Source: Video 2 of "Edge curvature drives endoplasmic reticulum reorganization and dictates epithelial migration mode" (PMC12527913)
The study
The authors make gaps of defined shape in cultured epithelial monolayers, and wounds in mouse embryonic skin, and ask how cells at gap edges of different curvature organise their internal structures and migrate.

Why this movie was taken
It is part of the basic description of the micropatterned gap assay. MDCK (canine kidney epithelial) cells were seeded around a flower-shaped PDMS stencil, left 15–18 h to form a confluent monolayer, and the stencil was then lifted off to leave a gap with edges of different curvature (convex and concave). No drug treatment is mentioned. Single bright-field view, with no fluorescent marker; cells surround the empty gap. The clock printed in the frames runs from 0 to 570 min over 20 frames, which is 30 min per frame if evenly spaced; how soon after stencil removal time 0 falls is not stated. Scale bar 50 µm.

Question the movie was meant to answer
What do the cells around a flower-shaped gap do over time after the stencil is removed, and how do the gap's outline and area change?

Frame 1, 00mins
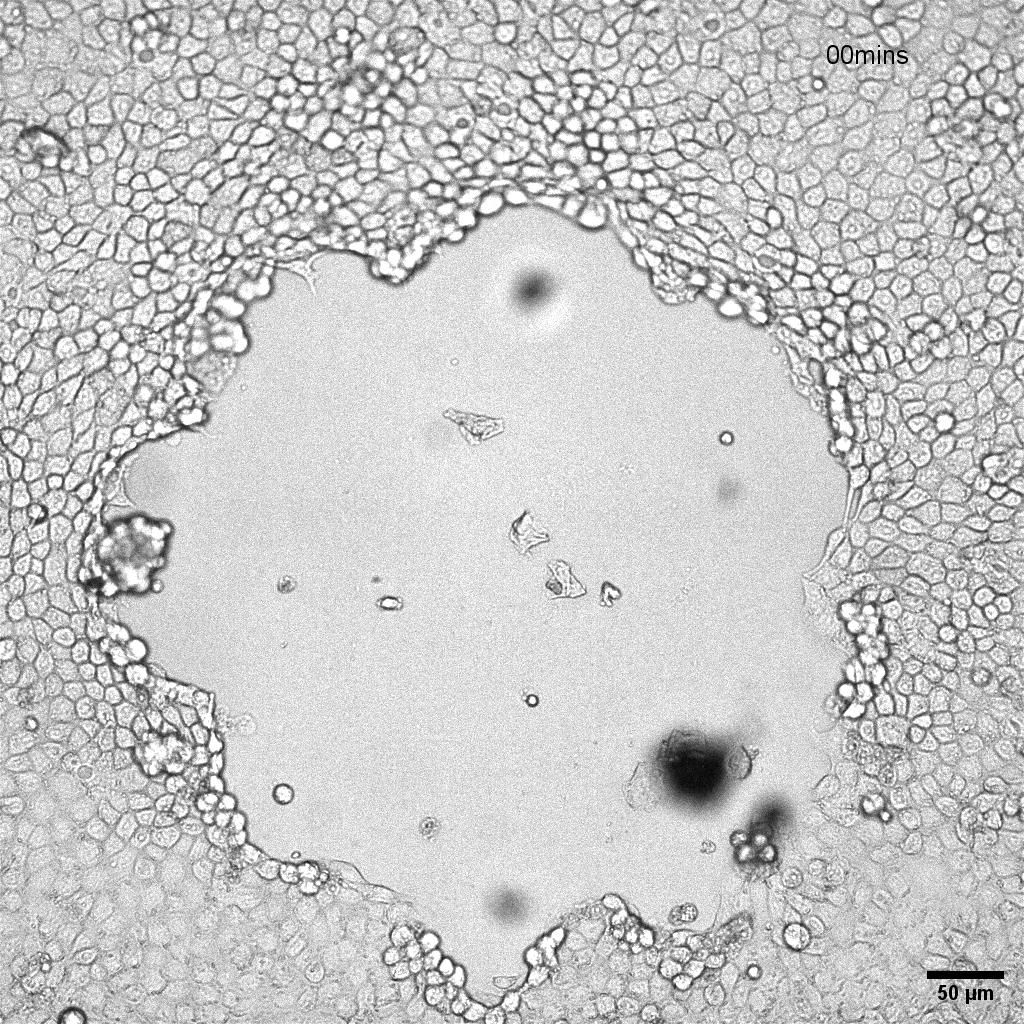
This is an MDCK kidney epithelium, a single sheet whose cells are held together by cadherin junctions linked to actin and gripped to the substrate through integrins. Lifting the stencil gives its border cells free space without the crushing of a scratch wound. In other epithelia, such cells close gaps in two ways: they crawl, with Rac- and Arp2/3-driven lamellipodia pulling on the substrate, or they contract a shared actomyosin cable like a purse string. Edge curvature biases the choice: in earlier MDCK gaps, recesses carried stronger cables and moved faster, while tissue tips bulging into the gap relied more on lamellipodia (PMC4510701). The flower outline tests this by putting tips (convex) beside recessed lobes (concave) in one monolayer.

At time 0 the gap is open, roughly 500 µm across, and ringed by a continuous, densely packed sheet. Many border cells are still rounded and refractile, piled where the stencil wall probably confined them, so they have barely spread. Activation is uneven, though: a few border cells on the right and lower edges already extend thin, flat sheets, and one at the upper left sends out a forked protrusion. Some lobes are lined by elongated cells with smooth arcs, compatible with edge tension, but bright field cannot show a cable. A few sharp-edged fragments and small round bodies lie in the gap; their angular outlines suggest residue rather than spread cells, and the advancing sheet may meet them.

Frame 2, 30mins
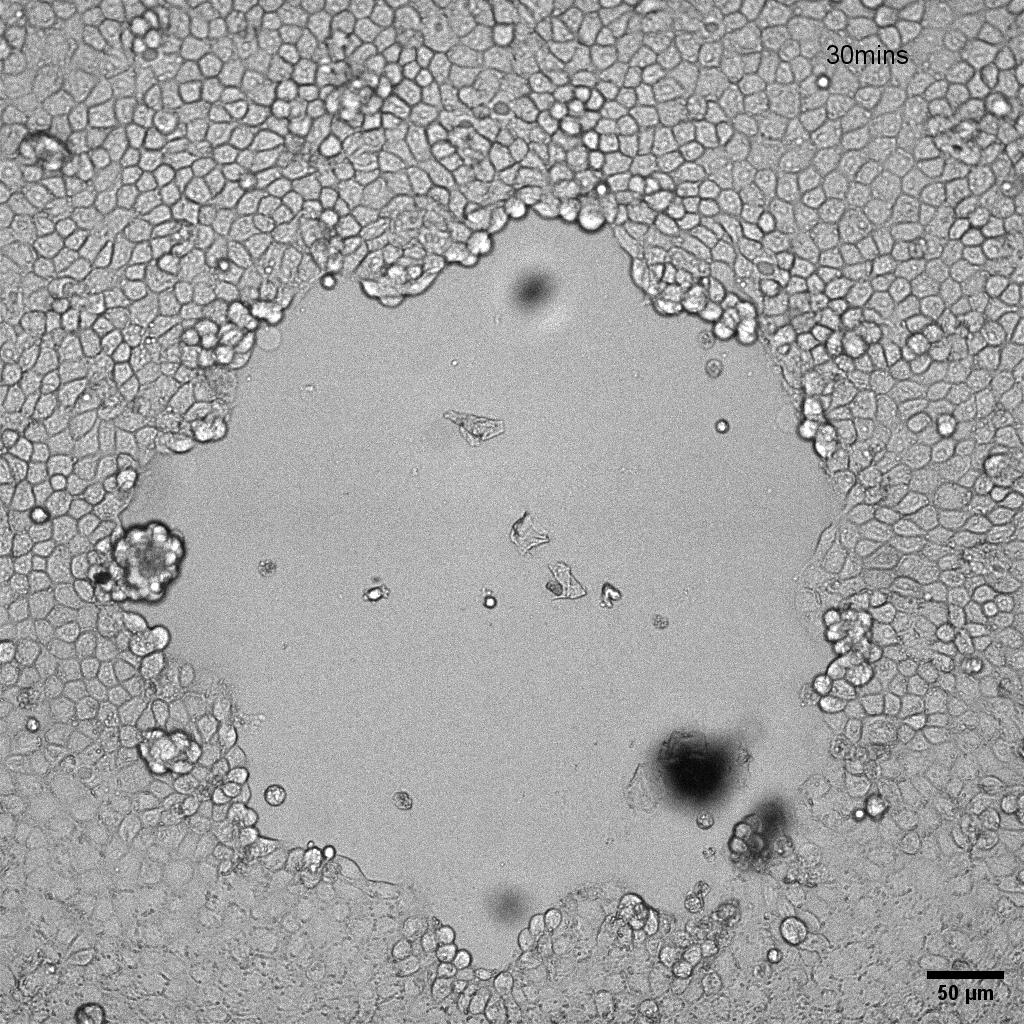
The border epithelium has begun to move into the gap, mainly by relaxing and spreading: much of the edge has advanced roughly 10 µm, some stretches about 20 µm, and the narrow lower recess slightly more than 20 µm. That is quick for MDCK sheets, which crawled at roughly 4-11 µm per hour after release from smaller stencils (PMC4831833), so crawling is probably helped by release of cells the stencil had squeezed. The upper-left border supports this, as its thin, compressed cells have become broader polygons, and the forked protrusion and the smooth dark arcs in the lobes have given way to flat, faint margins. Those arcs may therefore have reflected confinement as much as edge tension.

The response is uneven. Rounded cells still line the top recess, which has barely moved, while tissue tips and several other recesses have both advanced, so no clear curvature rule has emerged. The flower outline persists around a slightly smaller gap. The angular objects in the gap have kept their shape and position, as inert residue would.

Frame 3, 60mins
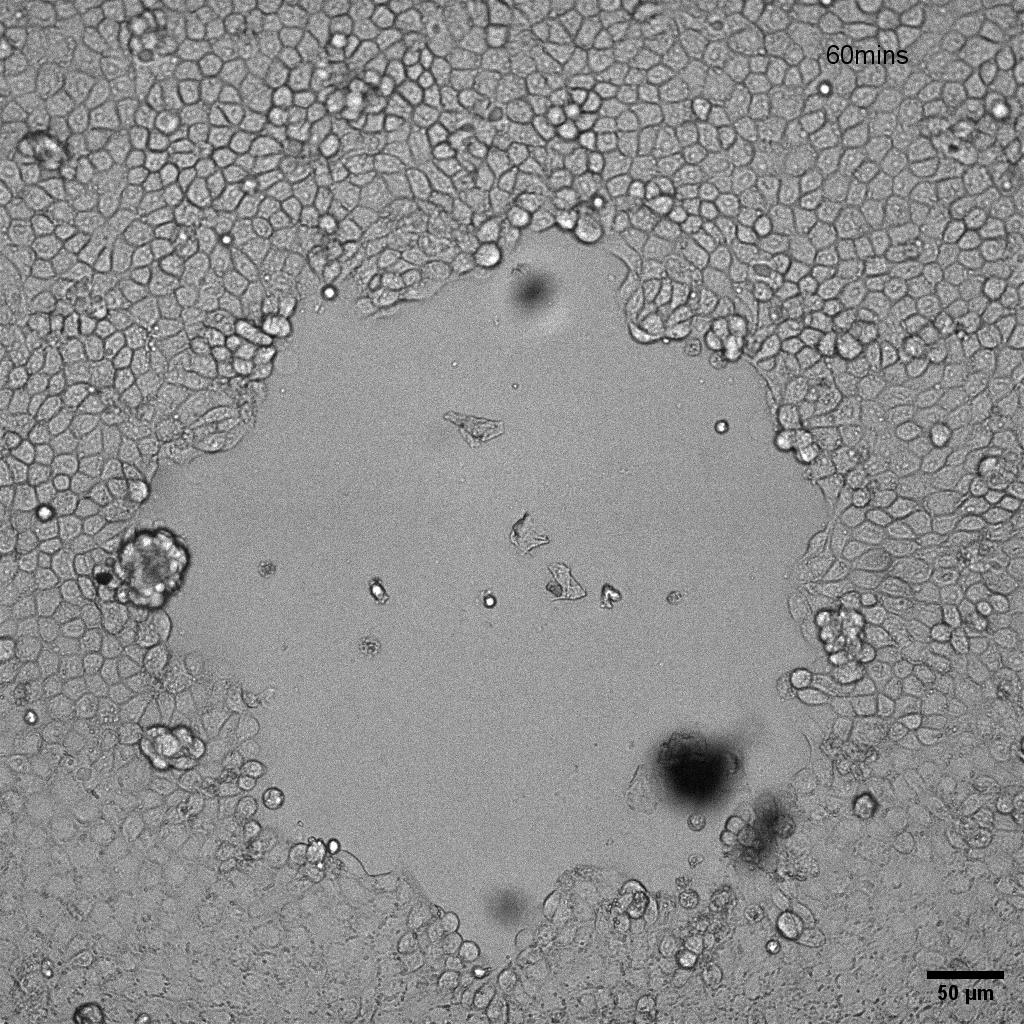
The border epithelium keeps advancing while more of its rounded cells settle into the spread sheet. Along the upper-left tips, the bright beads of cells at 30 min are now mostly flat, elongated cells with thin, ragged margins. At the lower tip, between the lower recess and the dark blob, a broad, flat cell with a granular, ragged margin has taken the front. These margins look lamellipodial, so cell crawling probably drives the advance here. The left tip and parts of the right border have gained roughly another 15-20 µm. The top recess, which lagged before, has now moved about 10 µm as some of its rounded cells flatten, suggesting that its delay was partly slow spreading rather than an effect of curvature alone.

Not every edge looks alike. Smooth, dark contours now bound the upper-right tip, the adjoining flank of the top recess and a small scallop at the lower left. Tension along an actomyosin cable could produce these, but so could a thick, unspread cell margin. The gap is smaller, with its lobes still recognisable but some corners softening.

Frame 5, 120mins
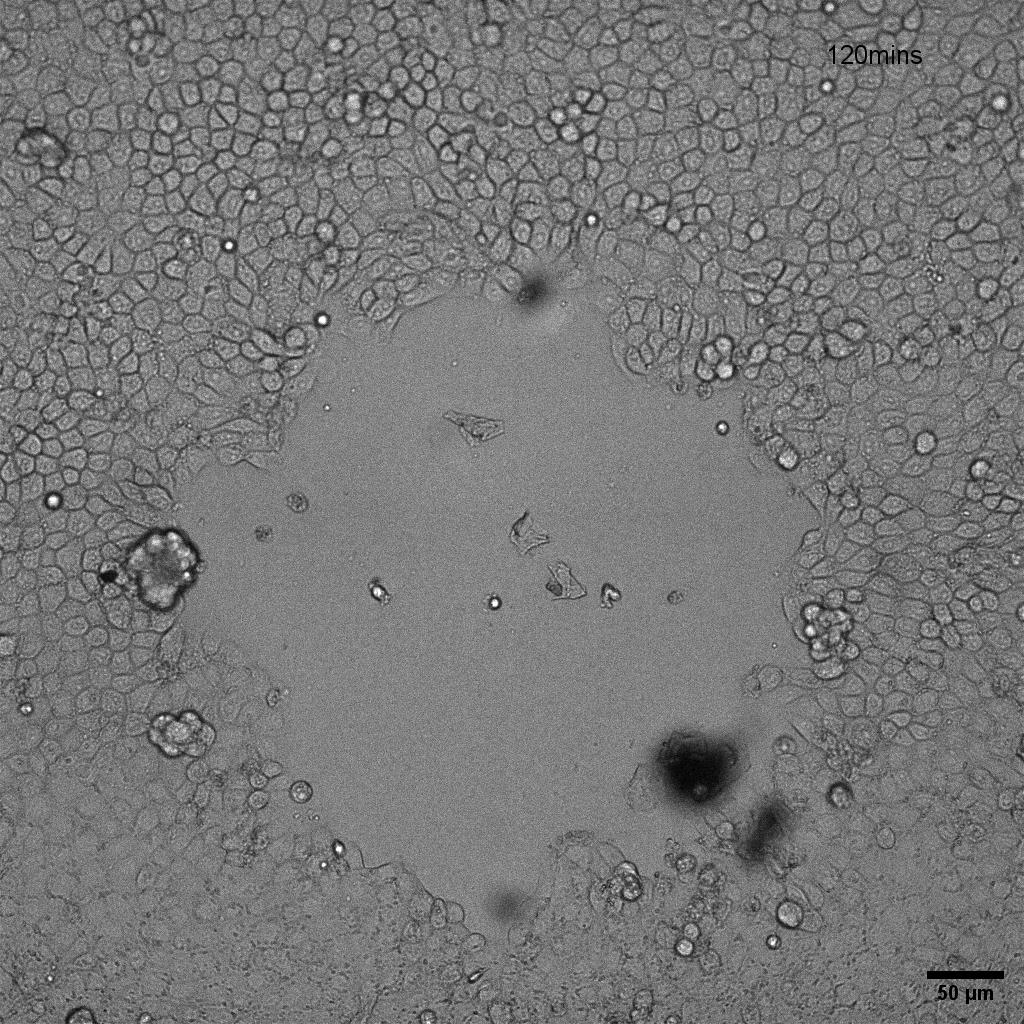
The border epithelium is now advancing as a connected sheet, and the lagging top recess has caught up: its edge moved roughly 40 µm in the hour at its apex, less on its flanks, as nearly all its rounded cells flattened and joined the sheet. That supports slow spreading as the cause of its delay. At the lower-right tip, a rounded cell flattened behind a ragged front and advanced about 20 µm while still joined to its followers, and the broad, ragged-edged cell at the lower tip moved about 24 µm, which suggests lamellipodial crawling at both.

Cells behind the edge are also involved. The clumps of cells resting on the sheet near the left and right margins were carried about 7-13 µm toward the gap, while landmarks deeper in the tissue hardly moved, so followers are probably stretching or migrating behind the leaders.

The dark contour at the upper-right tip thinned as the tip advanced, favouring a thick, unspread margin there. The lower-left scallop stays dark and nearly stationary, so local tension remains possible. The right recess gained only about 6 µm, so curvature still does not predict speed. The gap is smaller, with a shallower top lobe.

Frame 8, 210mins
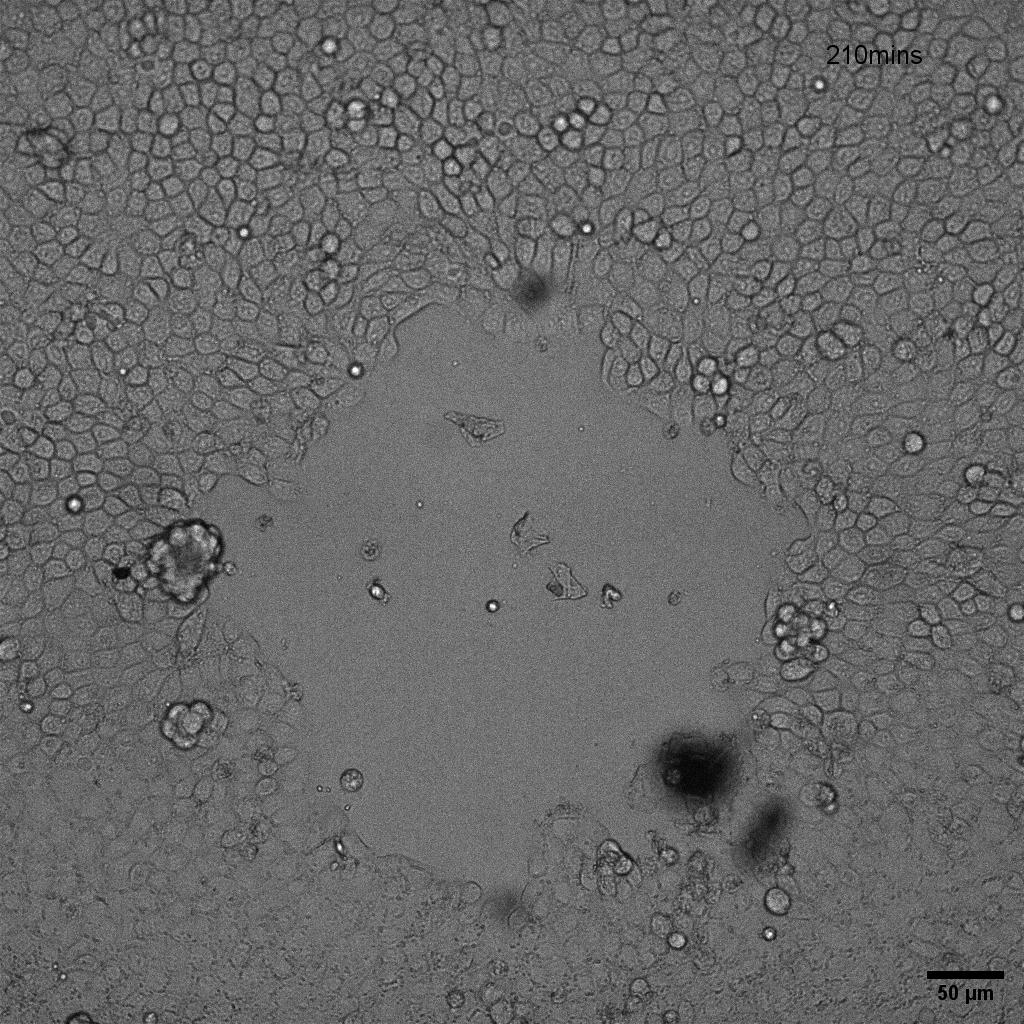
The epithelium keeps closing the gap as a connected sheet, and the movement now reaches farther back. The clumps of cells at the left and right margins were carried about 16 and 18 µm toward the gap, and a particle resting on the sheet several cells behind the left edge about 13 µm. Behind the top recess, cells are drawn out toward the gap, suggesting that the advancing front stretches its followers through their junctions.

Edge behaviour is becoming more distinct. The upper-right tip, the front below the right-hand clump and the broad cell leading the lower tip gained roughly 20-25 µm with thin, irregular margins, consistent with lamellipodial crawling. Smooth, dark arcs persist in hollows: one on the left flank of the top recess has barely moved, and the lower-left scallop now joins a longer, multicellular arc. Shared actomyosin tension is therefore more plausible there, though unproven. The right recess gained less than 10 µm, but the top recess moved about 20 µm or slightly more, so concave edges are not uniformly slow.

The gap is smaller, still lobed, with a little over half of its first area left.

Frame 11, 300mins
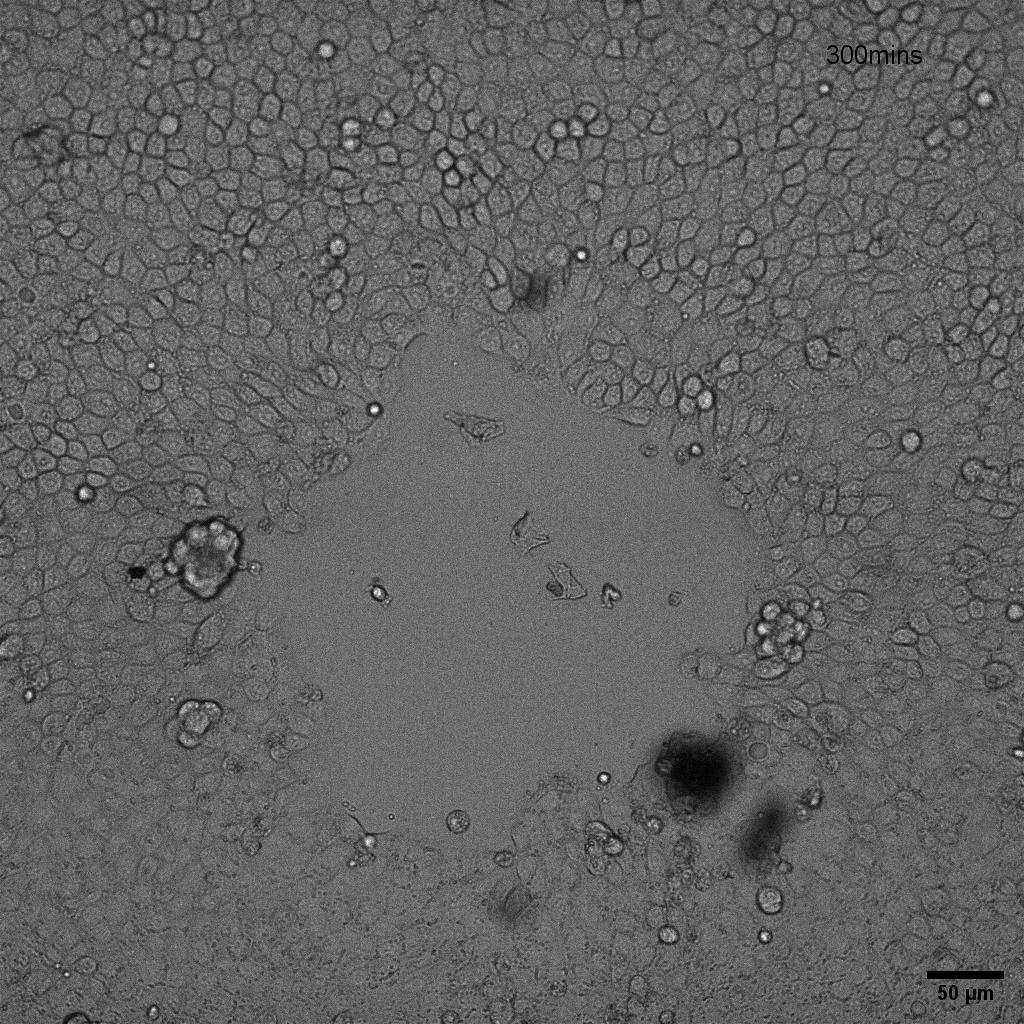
The recesses are now keeping pace with or outrunning many of the tips, so the epithelium is filling in its own lobes. The right recess, the slowest until now, gained about 25-30 µm and lost most of its notch. The left recess also largely filled, while most tips, including the broad cell leading the lower one, advanced about 15-20 µm; a bead on the flank of the upper-left tip was carried farther, about 28 µm. A tensile edge would straighten hollows this way, since it pulls a concave margin into the gap, but so would crawling cells converging from both flanks.

The dark edges do not settle it. The arc on the left flank of the top recess finally moved, by about 16-20 µm, and shortened, compatible with contraction. The long lower-left arc instead mostly faded as its front advanced, leaving only a short, dark notch, which weakens my case for a lasting multicellular cable there. Elongated cells behind the upper-left front point toward the gap, and both marginal clumps were carried another 12-14 µm, so followers still move with the edge.

The gap is clearly smaller, its widest span down from roughly 390 to 350 µm, and its flower outline is becoming a rounded polygon.

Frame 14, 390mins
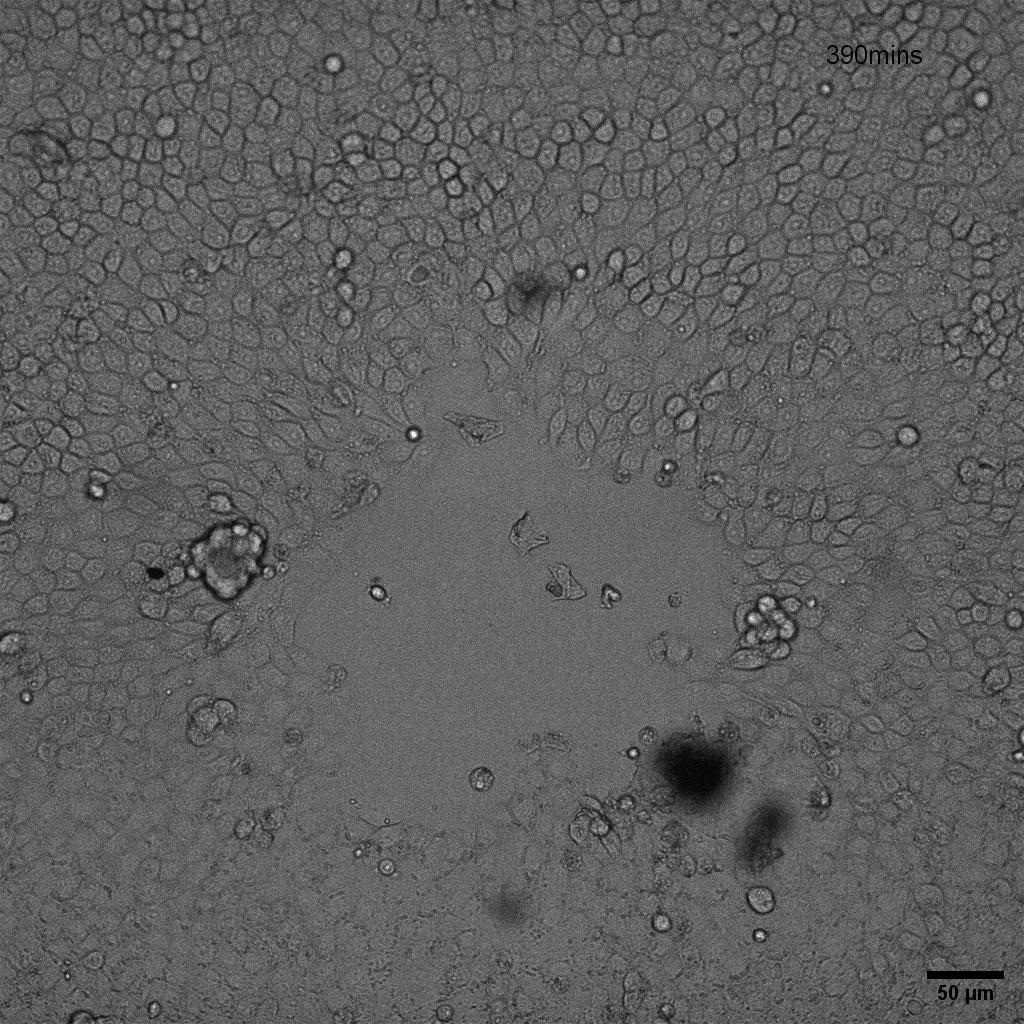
The epithelium keeps closing the gap, now led at the top by the two tips beside the top recess and at the bottom by the broad, ragged-edged cell of the lower tip, which gained about 28 µm. The upper-left tip carried a bead about 30 µm, and material on the upper-right tip moved 20-25 µm, with parts of that front going farther. The mouth of the recess between them narrowed from about 160 to 80 µm, so the lobe has sharpened again, and the rounding trend was not general. The apex advanced too, by about 23 µm, so the recess narrowed because its flanks converged faster than its floor moved.

Cells behind both tips have become spindles pointing into the gap, and the margins ahead are thin, which suggests lamellipodial crawling with followers stretched through their junctions. The dark arc on the recess's left flank has shrunk to a trace at the corner of the apex. At 360 min a smooth, thin concave rim spanned several cells there, and it is fainter now. Local tension therefore remains possible in the apex, as it does beside a short smooth arc that has appeared on the left edge.

The right front gained about 23 µm, while the left and right clumps followed by 15 and 9 µm. The widest span has fallen from about 350 to 325 µm.

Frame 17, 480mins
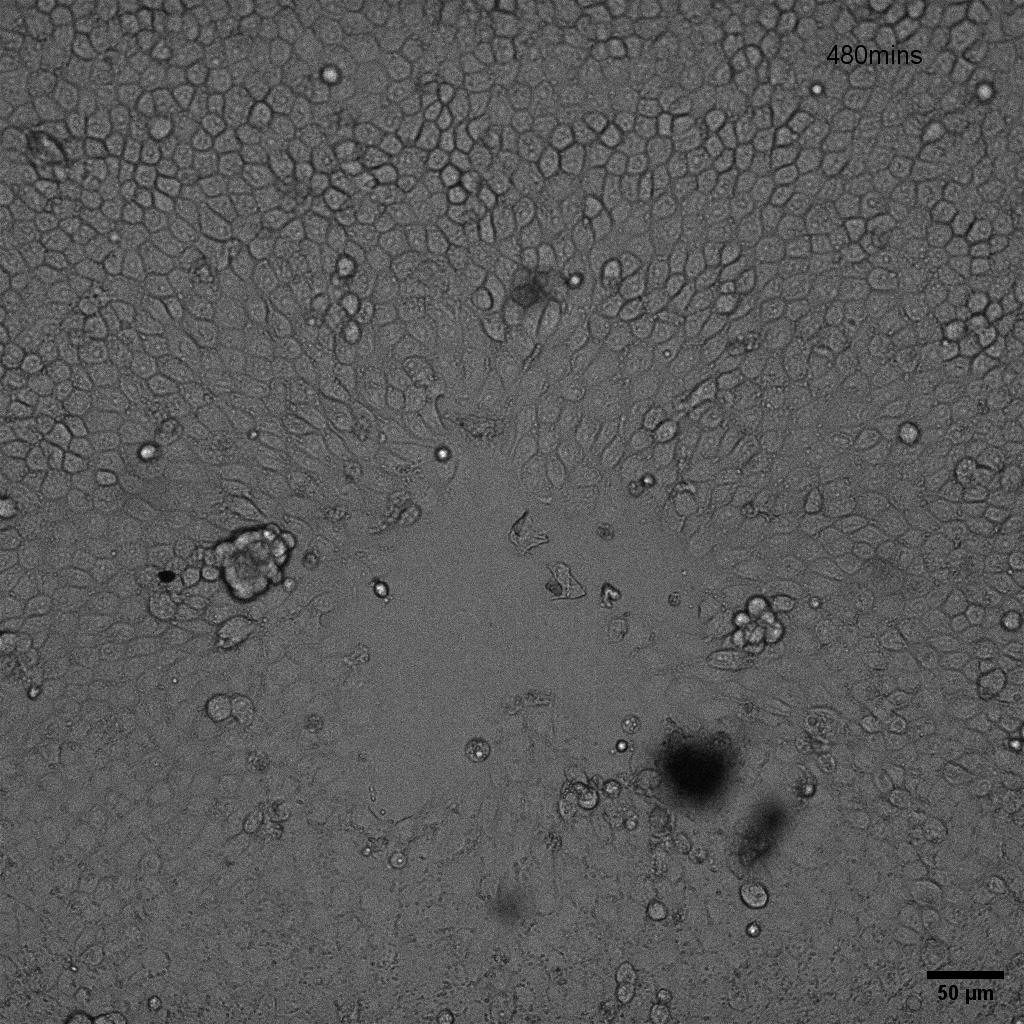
The epithelium is now filling the sharpened top recess as its two flanking tips converge. The spacing between them has fallen from about 80 to 50 µm. The pocket behind the inert fragment in this lobe has filled with cells, and the fragment itself is now blurred and granular, as if the sheet were crawling over or around it. Elongated cells follow on both sides, compatible with lamellipodial crawling, though tension across the narrow recess could help.

The upper-left tip's bead moved about 23 µm, and a granule on the upper-right front about 37 µm, slowing over the interval. A round cell on the right front and the broad cell leading the lower tip both moved about 30 µm. The right clump moved only about 8-9 µm, so the margin ahead is probably stretching its followers. On the left, material at the front moved about 20 µm, the clump 15 µm and a particle behind it about 9 µm, a similar gradient.

The lower-left recess lags: its corner advanced only about 5 µm. It is bounded by two smooth, dark margins that meet in a notch, apparently where two cells join. A tense cable shared across that junction would tend to flatten the notch, so strong common tension seems unlikely there. The gap is smaller and again uneven.

